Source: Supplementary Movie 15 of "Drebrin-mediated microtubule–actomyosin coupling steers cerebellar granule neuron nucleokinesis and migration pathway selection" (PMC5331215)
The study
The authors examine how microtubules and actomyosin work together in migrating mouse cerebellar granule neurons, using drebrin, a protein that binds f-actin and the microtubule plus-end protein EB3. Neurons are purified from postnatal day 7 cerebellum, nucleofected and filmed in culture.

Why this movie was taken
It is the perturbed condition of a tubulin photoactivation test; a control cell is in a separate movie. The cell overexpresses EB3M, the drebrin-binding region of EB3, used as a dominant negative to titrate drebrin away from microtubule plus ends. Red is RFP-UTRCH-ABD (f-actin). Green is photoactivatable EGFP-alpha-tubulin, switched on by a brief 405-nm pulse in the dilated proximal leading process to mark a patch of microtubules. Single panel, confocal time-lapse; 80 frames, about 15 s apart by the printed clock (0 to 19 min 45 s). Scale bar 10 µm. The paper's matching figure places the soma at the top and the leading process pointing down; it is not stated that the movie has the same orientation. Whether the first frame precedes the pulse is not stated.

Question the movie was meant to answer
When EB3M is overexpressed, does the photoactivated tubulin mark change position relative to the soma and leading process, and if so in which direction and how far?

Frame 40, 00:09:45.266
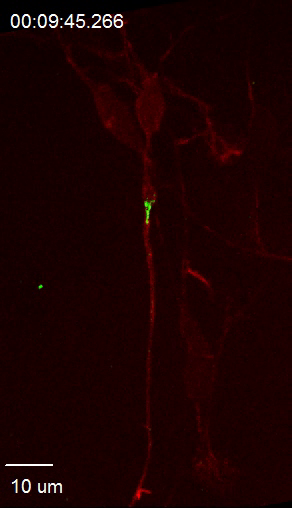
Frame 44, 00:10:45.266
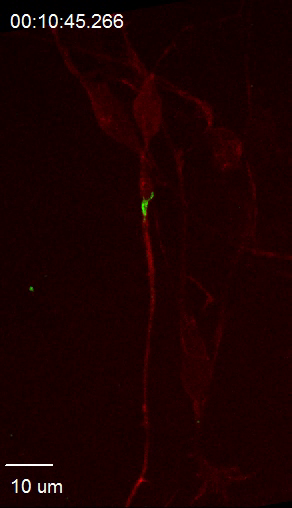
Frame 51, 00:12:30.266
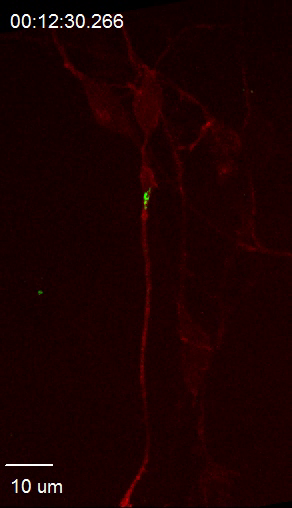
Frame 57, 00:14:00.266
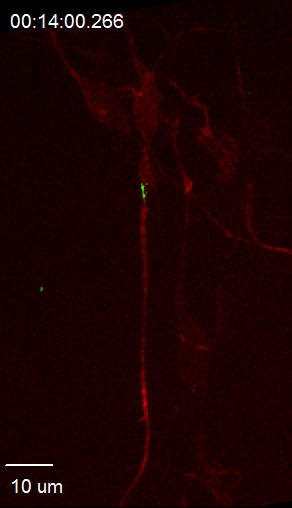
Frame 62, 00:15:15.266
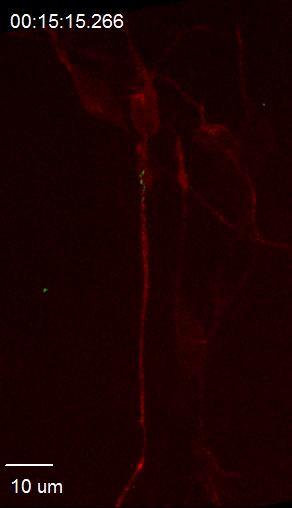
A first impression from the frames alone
A marked microtubule strand points at one flank of the swelling before an f-actin spike and then a lasting bulge appear there. Seen: from about 9:30 to 11:45 the second strand of the V leans toward one flank of the swelling. A thin f-actin line leaves that flank by about 11:15, and a clearer spike with a bright base stands there at 12:15-12:45. After the strand has gone, a lateral bulge remains on the same side from about 15:00 to the end. The notes treated this bulge as a remnant of the swelling. Inference: it may instead be a nascent lateral protrusion or branch whose site was first visited by microtubules that slid or splayed. Without drebrin coupling, microtubules might target the cortex at the wrong place. A crossing neurite or chance alignment in projection could look the same.

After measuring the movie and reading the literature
A side line was there before the microtubules
In one neuron a marked microtubule strand leaned toward the side of a swelling where an actin spike later flashed, but a faint actin line already met that side before the strand arrived, so this single event does not show that microtubules chose the site.

Whether microtubules caused the spike cannot be tested here: there are no z-slices, no second cell with a split mark and no plus-end marker. What follows is one cell and one event.

A migrating granule neuron has a swelling in its proximal leading process. The first reader proposed that a marked microtubule strand pointed at one flank before an actin spike, then a lasting bulge, appeared there, as if microtubules had picked the site.

The parts are real. One arm of the mark leans right and reaches about 2 um off the process axis in frames 39-46. A spike then stands on the same flank in frames 50-52. It is the strongest signal of the movie in its distance band, about twice anything before it, and this is the best point in favour of the proposal.

The order is not so simple. A thin red line already leaves this flank, clearly by eye in frames 28-34, before the arm leans. In the same rows 17 of 18 frames from 16 to 33 stand above the opposite flank's 95% level, but a crossing neurite supplies part of that signal up to frame 27, so the safe lead is 1.5-2.5 minutes. The line is no stronger during the lean than before it. The tip ends at or inside the rim, distal to the line, and no marked tubulin is detected in the spike, although unmarked microtubules would be invisible.

The bulge is not shown to be a new structure. The widest row of the flank can be followed from the swelling to the late bulge without its width collapsing. Against a purely passive remnant, its edge brightens and sharpens again late, peaking at frame 75.

One further event speaks against a need for a strand: a left-flank stub in frames 4-10 stands beside a compact mark. In the control movie the mark never splits, so it cannot test the link, and my automatic count of control protrusions failed.

The best account is a flank with an existing contact, a filopodium or a neighbour's neurite, microtubules spreading within the swelling, and one actin flash. That the contact guided the strand is possible; that the strand promoted the flash is less likely but not excluded.

The paper reports only retreat of marks. Fig. 6c shows this cell at 12:30 and 13:30 without comment on its sides. In axons, actin filopodia come first and microtubules enter later, helped by drebrin. This movie adds nothing established to that.

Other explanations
(a) The strand promotes the protrusion at that flank: about 10%. For: right order for the bright flash, close position, strongest flash of the movie. Against: 1 event, two flanks so chance agreement is easy, line there beforehand, no marked tubulin seen in the spike (dim or unmarked microtubules cannot be excluded).
(b) Reverse order, an existing actin line or contact guides the strand: about 12%. For: line clear by frame 28, arm by about 36-39. Against: the tip is at y 190-195 and the line at 182-186, and simple spreading along the lower rim fits too.
(c) The flash itself belongs wholly to another neurite: about 4%. For: a line runs on toward the neighbouring neurite. Against: the base is on the swelling and is brightest there.
(d) Display artefact: about 2%. Red is altered under bright green and every eighth frame is noisier (41, 49, 57), but the spike spans frames 50-52 and lies outside the green.

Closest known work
PMC8899016 (opened at passages) is nearest: axonal filopodia arise first from actin patches, must then be invaded by a microtubule to mature, and drebrin promotes microtubule-tip entry (citing Ketschek et al. 2016, not found in search). Same: actin and microtubules at a lateral protrusion, actin first. Differs: sensory axons, many events, actual entry; here 1 cell, a migrating neuron with EB3M, no entry seen.
PMC5575062 (opened at passages): microtubules modulate f-actin dynamics through drebrin E in polarising neurons; growth cones.
PMC4245908 (opened at passages): microtubules move back toward the nucleus in stalled GnRH neurons; matches the retreat, not the side spike.
PMC5331215 (source): same cell, retreat only.
Left as new: nothing established, only an uncommented single event.

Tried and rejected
Line contrast in a window tied to the widest row jumped onto a crossing neurite; its correlation with lean (-0.19, p=0.26, autocorrelated frames) is not relied on. Fixed rows with left-flank and lower right-flank nulls replaced it, and distance bands showed that frames 15-27 are contaminated by the crossing neurite, so my first lead time of 4-5 min was withdrawn. Left-flank peaks at frames 4, 7 and 15 in a check are the neighbouring soma, not counted. The control protrusion search failed its own positive case and is not used. A wholly new bulge was rejected by tracing its row. No duplicated frames.

